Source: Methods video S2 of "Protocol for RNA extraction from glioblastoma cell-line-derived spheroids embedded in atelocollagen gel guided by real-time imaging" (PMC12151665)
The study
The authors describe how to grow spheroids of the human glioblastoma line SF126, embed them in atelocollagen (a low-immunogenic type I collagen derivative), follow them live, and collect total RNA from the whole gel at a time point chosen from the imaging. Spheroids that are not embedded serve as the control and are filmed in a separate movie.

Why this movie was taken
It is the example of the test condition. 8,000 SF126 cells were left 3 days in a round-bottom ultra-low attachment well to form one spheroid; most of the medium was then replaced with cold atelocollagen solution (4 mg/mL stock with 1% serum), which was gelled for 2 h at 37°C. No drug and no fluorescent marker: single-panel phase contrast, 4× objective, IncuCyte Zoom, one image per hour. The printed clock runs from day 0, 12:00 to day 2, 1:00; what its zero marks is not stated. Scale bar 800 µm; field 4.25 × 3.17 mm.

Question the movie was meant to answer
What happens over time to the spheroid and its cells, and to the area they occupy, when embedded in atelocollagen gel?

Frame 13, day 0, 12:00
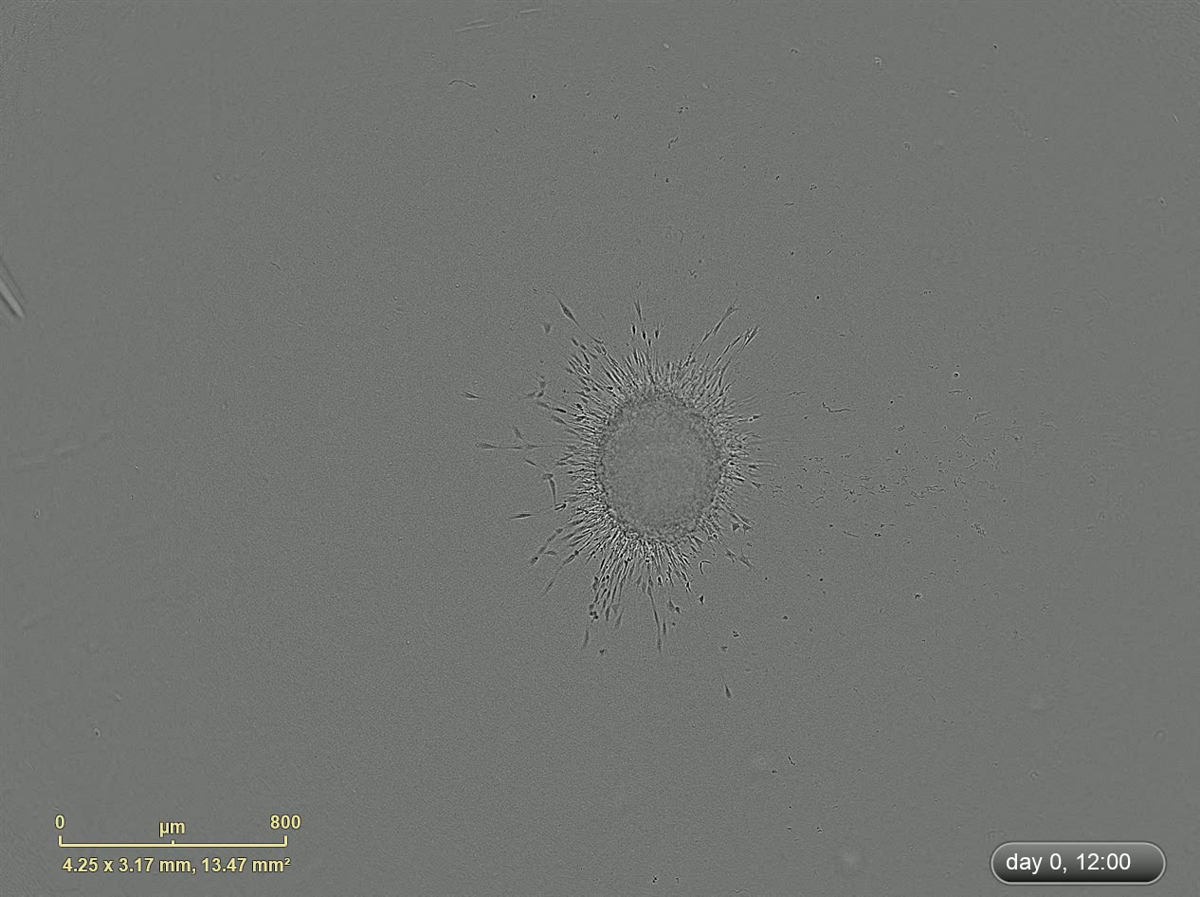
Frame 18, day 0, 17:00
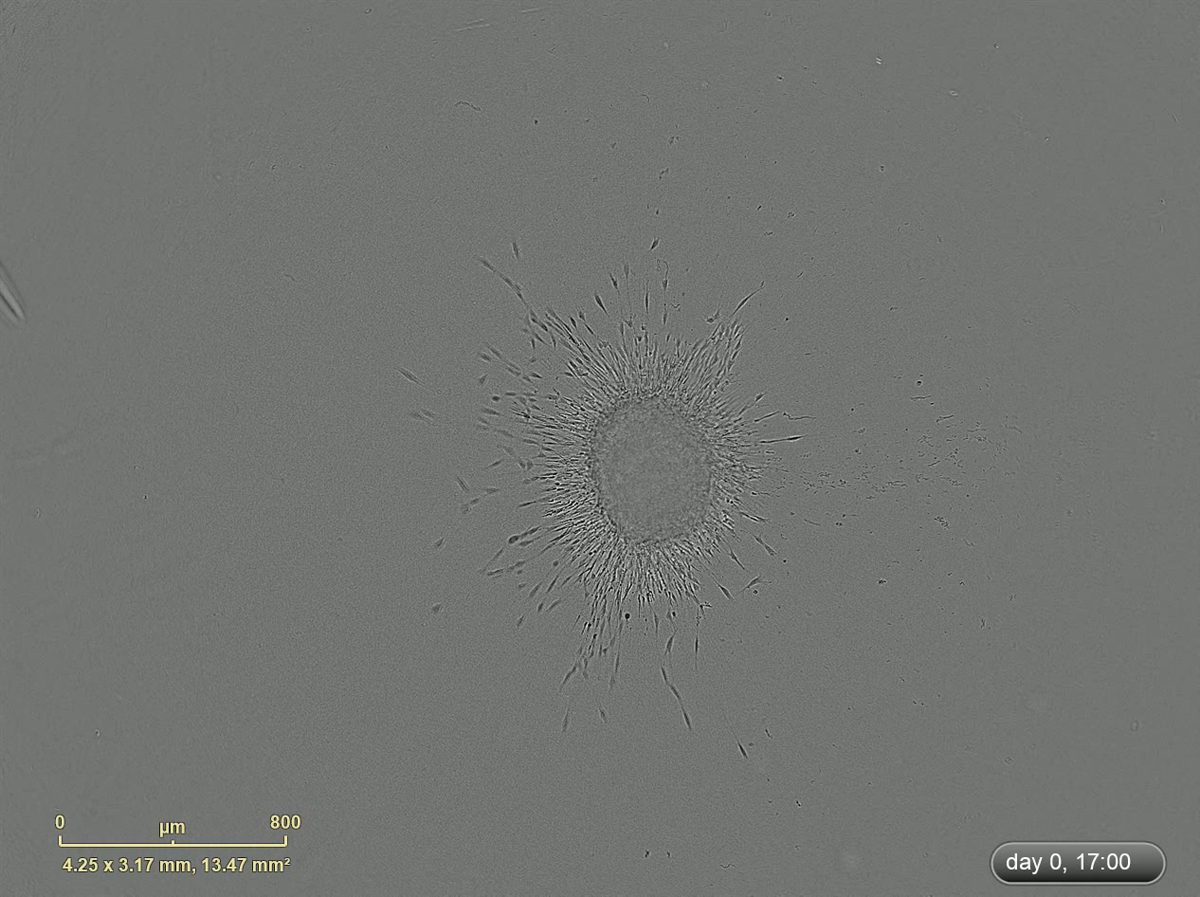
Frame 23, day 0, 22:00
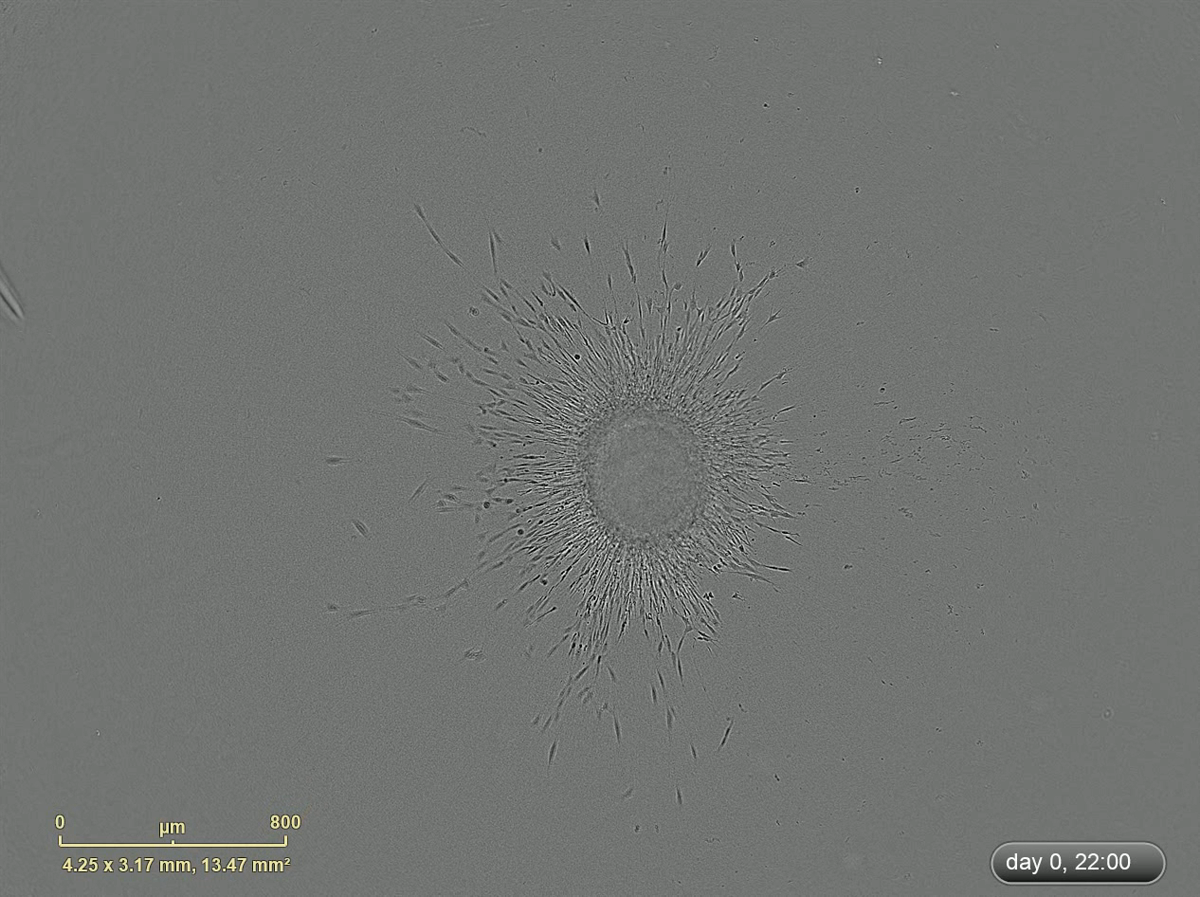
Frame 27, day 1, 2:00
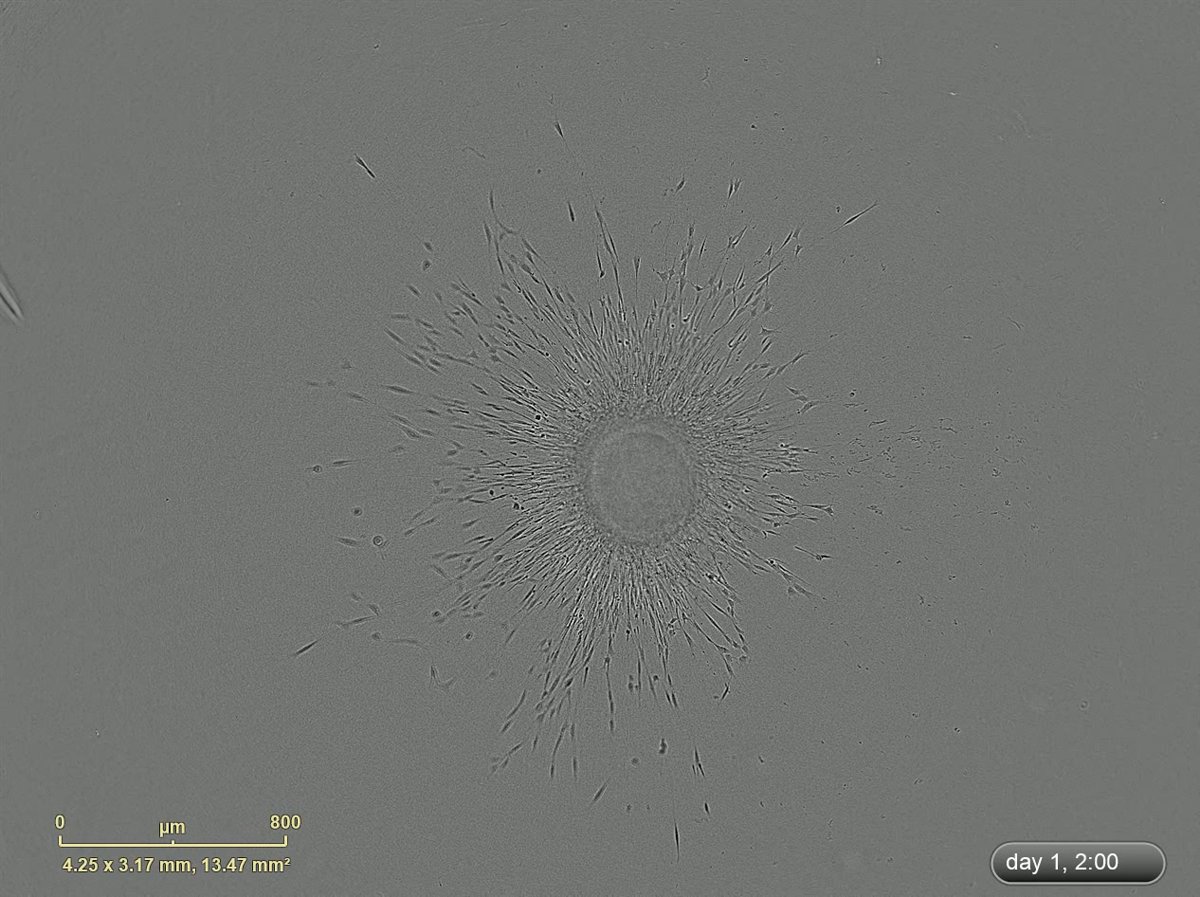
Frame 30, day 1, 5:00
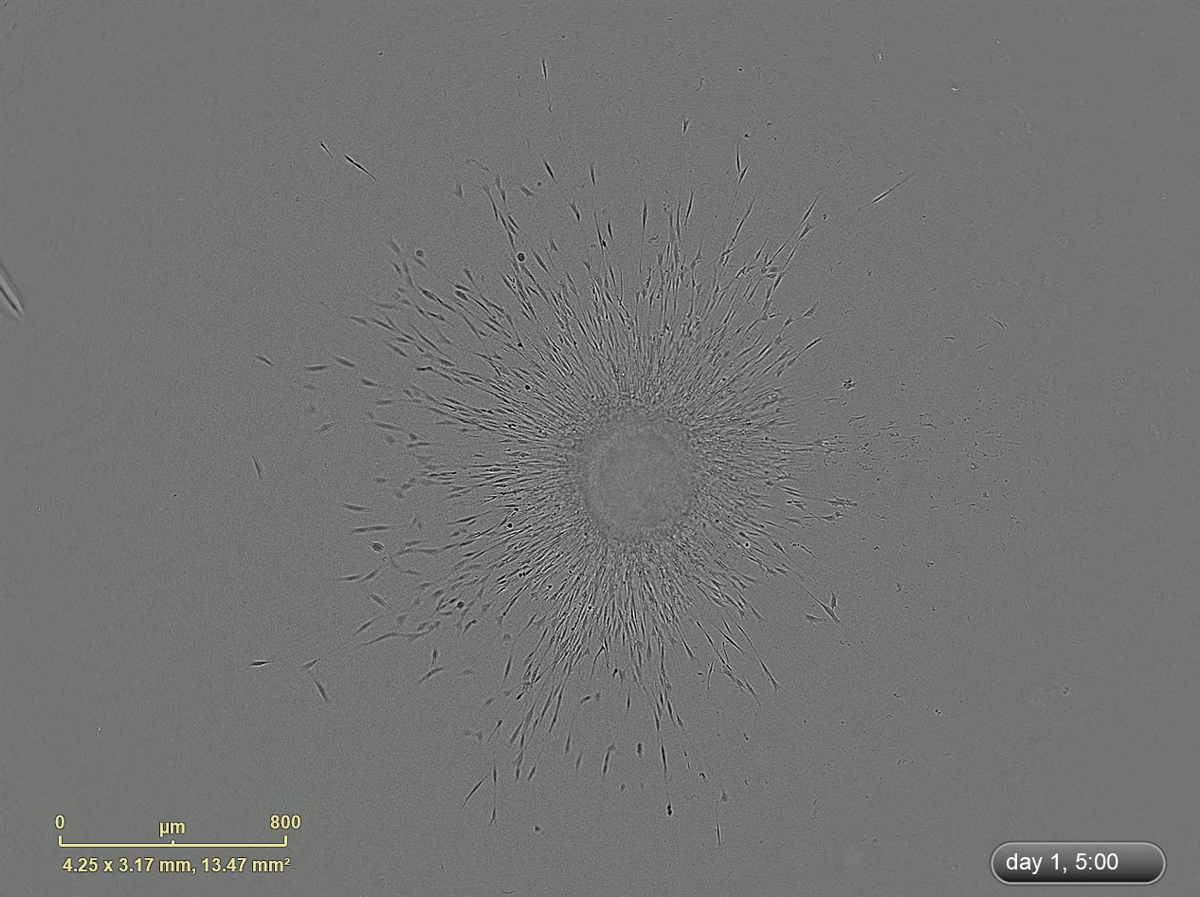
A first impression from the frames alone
One side of the gel behaves like a loose sheet: a long inward slide that hardly decays with distance. Seen and measured in the notes: particles on this flank travel about 800 µm inward over 37 h, while the core moves only about 170 µm, and away from that flank. The shift hardly falls over several hundred µm. Established knowledge: displacement around a contractile source in an anchored, linearly elastic gel should fall with distance, although fibrous gels transmit strain farther. Inference: the gel probably detached from the low-attachment wall there and is dragged as a piece. The gap between these particles and the core closes by roughly 600 µm, so matrix must densify, fold or move out of plane near the spheroid, yet the cells there stay in straight radial rows with no visible buckling.

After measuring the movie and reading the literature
Tumour ball reels in its gel, unevenly
In one filmed well, the collagen around a brain-tumour cell ball moves inward from all sides for two days; gel on one side travels about 0.7–0.8 mm and two to four times faster than on the other, but it converges and compresses rather than sliding as a loose sheet.

This is one well and one embedded spheroid. Its gel edge and depth were not imaged, there is no cell-free gel, and no second embedded well, so the cause cannot be tested here.

What is seen is clear. The cells spread outward while their matrix comes inward. On the right, specks stream towards the spheroid all through the movie, and image correlation shows inflow from every direction. A fixed scratch hardly moves and the two flanks move in opposite directions, so drift is excluded. The gel-free control shows no convergence.

The reader's distances are about right. All 11 listed forward tracks on the right move inward, 500-664 µm in 20-33 h; none lasts 37 h. Integrating speeds gives 720-800 µm, while the core shifts 150-170 µm leftward.

The loose-sheet picture does not hold. First, slow decay is not special to this flank. In frames 8-20 the exponents are -0.30 right and -0.41 left, a small difference in the reader's favour, but relative to the moving core they are -0.34 and -0.32, and in frames 20-34 the right is the steeper, -0.48 against -0.29. Late frames are too noisy to say. Second, the right-hand gel deforms: it is squeezed round the circumference by 1.7% per hour and slightly stretched along the radius. A loop of material loses nearly half its projected area in 21 h (approximate). Such convergence supplies compaction without folds, though the zone under the cells could not be measured.

What is real is a difference in amount. At one fixed distance the right moves 2.0, then 2.9, then 3.7 times faster than the left, or 1.2, 1.5 and 1.8 times relative to the core. With the core drifting left, this suggests that the right edge resists less. The low-attachment bowl makes slip plausible, but the paper says gels are still attached at harvest before being knocked out, and the imbalance is present from the first hours. Uneven gel thickness would do as well.

Neither the source text passages nor Figures 2, 3, 5 and 6 mention it. The physics is known: spheroids contract collagen before invasion, strain stiffening gives shallow decay, and cutting a gel on one side lets the free edge move in and suppresses invasion there. What remains new is the size of a spontaneous imbalance in one uncut well.

Decisive test: beads throughout, edge imaging in several wells, a cell-free gel and wall-anchored gels.

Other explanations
1. Ordinary long-range transmission in strain-stiffening collagen with an anchored edge. FOR: core and lab exponents about -0.2 to -0.5 on all sides in frames 8-34; Mark et al. simulate about -0.2 near a strongly contracting sphere with zero outer displacement. AGAINST: does not alone make one side faster or move the core; -0.2 is a near-field value (r/r0<2) and here r/r0 is roughly 3-7. Explains much of the shallow decay: 0.6. Explains the asymmetry alone: 0.15.
2. Uneven gel (thickness, concentration after 75 µL was pipetted into residual medium, meniscus) or an off-centre spheroid. FOR: mixing is manual; asymmetry is present from the start. AGAINST: nothing measured speaks against it; it is simply not imaged. 0.3.
3. Gel sliding down the round bottom, or syneresis after setting. FOR: motion in the earliest frames; no cell-free gel to exclude it. AGAINST: it lasts 49 h and converges on the spheroid from all sides. 0.1.
4. Particles in liquid or stage drift. AGAINST: debris and texture move together, flanks move in opposite directions, scratch nearly fixed. Under 0.03.

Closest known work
Nearest: PMC4896628 (Kopanska 2016; passages opened). Same: spheroid in collagen I, PIV, inward collagen flow at once and before invasion. They cut the gel on one side, giving a free boundary: the cut line moves towards the spheroid and invasion is suppressed on that side (n = 54 spheroids). Differs: deliberate cut, CT26 cells, accumulated displacement about 14 µm versus 0.7-0.8 mm here.

PMC7192581 (Mark 2020; passages opened). Same: glioblastoma spheroids (U87, A172), low-power brightfield, inward displacement, shallow decay from strain stiffening (-2 linear to about -0.2). Differs: 1.2 mg/ml gel, 12-24 h, about 200 µm (a breast cancer spheroid), fixed outer boundary in the model.

PMC11069407 (passages opened). Same: glioblastoma (GL261) spheroids draw far-field collagen inward before migration, with matrix accumulating near the surface. Differs: hundreds of minutes, 1 mg/ml, surface tension as subject.

PMC6702460 (two passages): gel contraction assay; nothing one-sided found. PMC11244807 and PMC4739727: abstract openings only.

Left as new: one uncut well with strong, lasting left-right imbalance and core drift. Size and setting are new; the mechanism is not.

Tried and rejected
- Full 37-h tracks on the right: none. First tracker: 0 of 15 full, most stopping after 15-24 h; second: mostly failed at hours with stage jitter, then crashed; third: up to 33 h. Backward tracks gave 337-577 µm in 19-29 h, i.e. slower, 18-20 µm/h, because they cover the late hours. One early track in a check spanned 37 h with 599 µm but scores as low as 0.13 and was not trusted; it is below 800 µm.
- Sector exponents that included outermost windows made the left look much steeper (-0.97 vs -0.33). Those windows sit near a static pattern that biases speed to zero; at matched distance the early core-frame difference vanished.
- Late left exponent (-1.13 lab, -2.26 to 0.12) is too loose to use; steeper late decay on the left is therefore not excluded.
- One left track (from 120 px) jumped sideways and was not used.
- Automatic front positions were plainly wrong at frame 13 and discarded, so lagging invasion on the right was not measured.
- Motion inside the invaded zone: PIV follows cells there, so densification, folding or lifting near the core could not be tested. The cell rows look straight, by eye only.

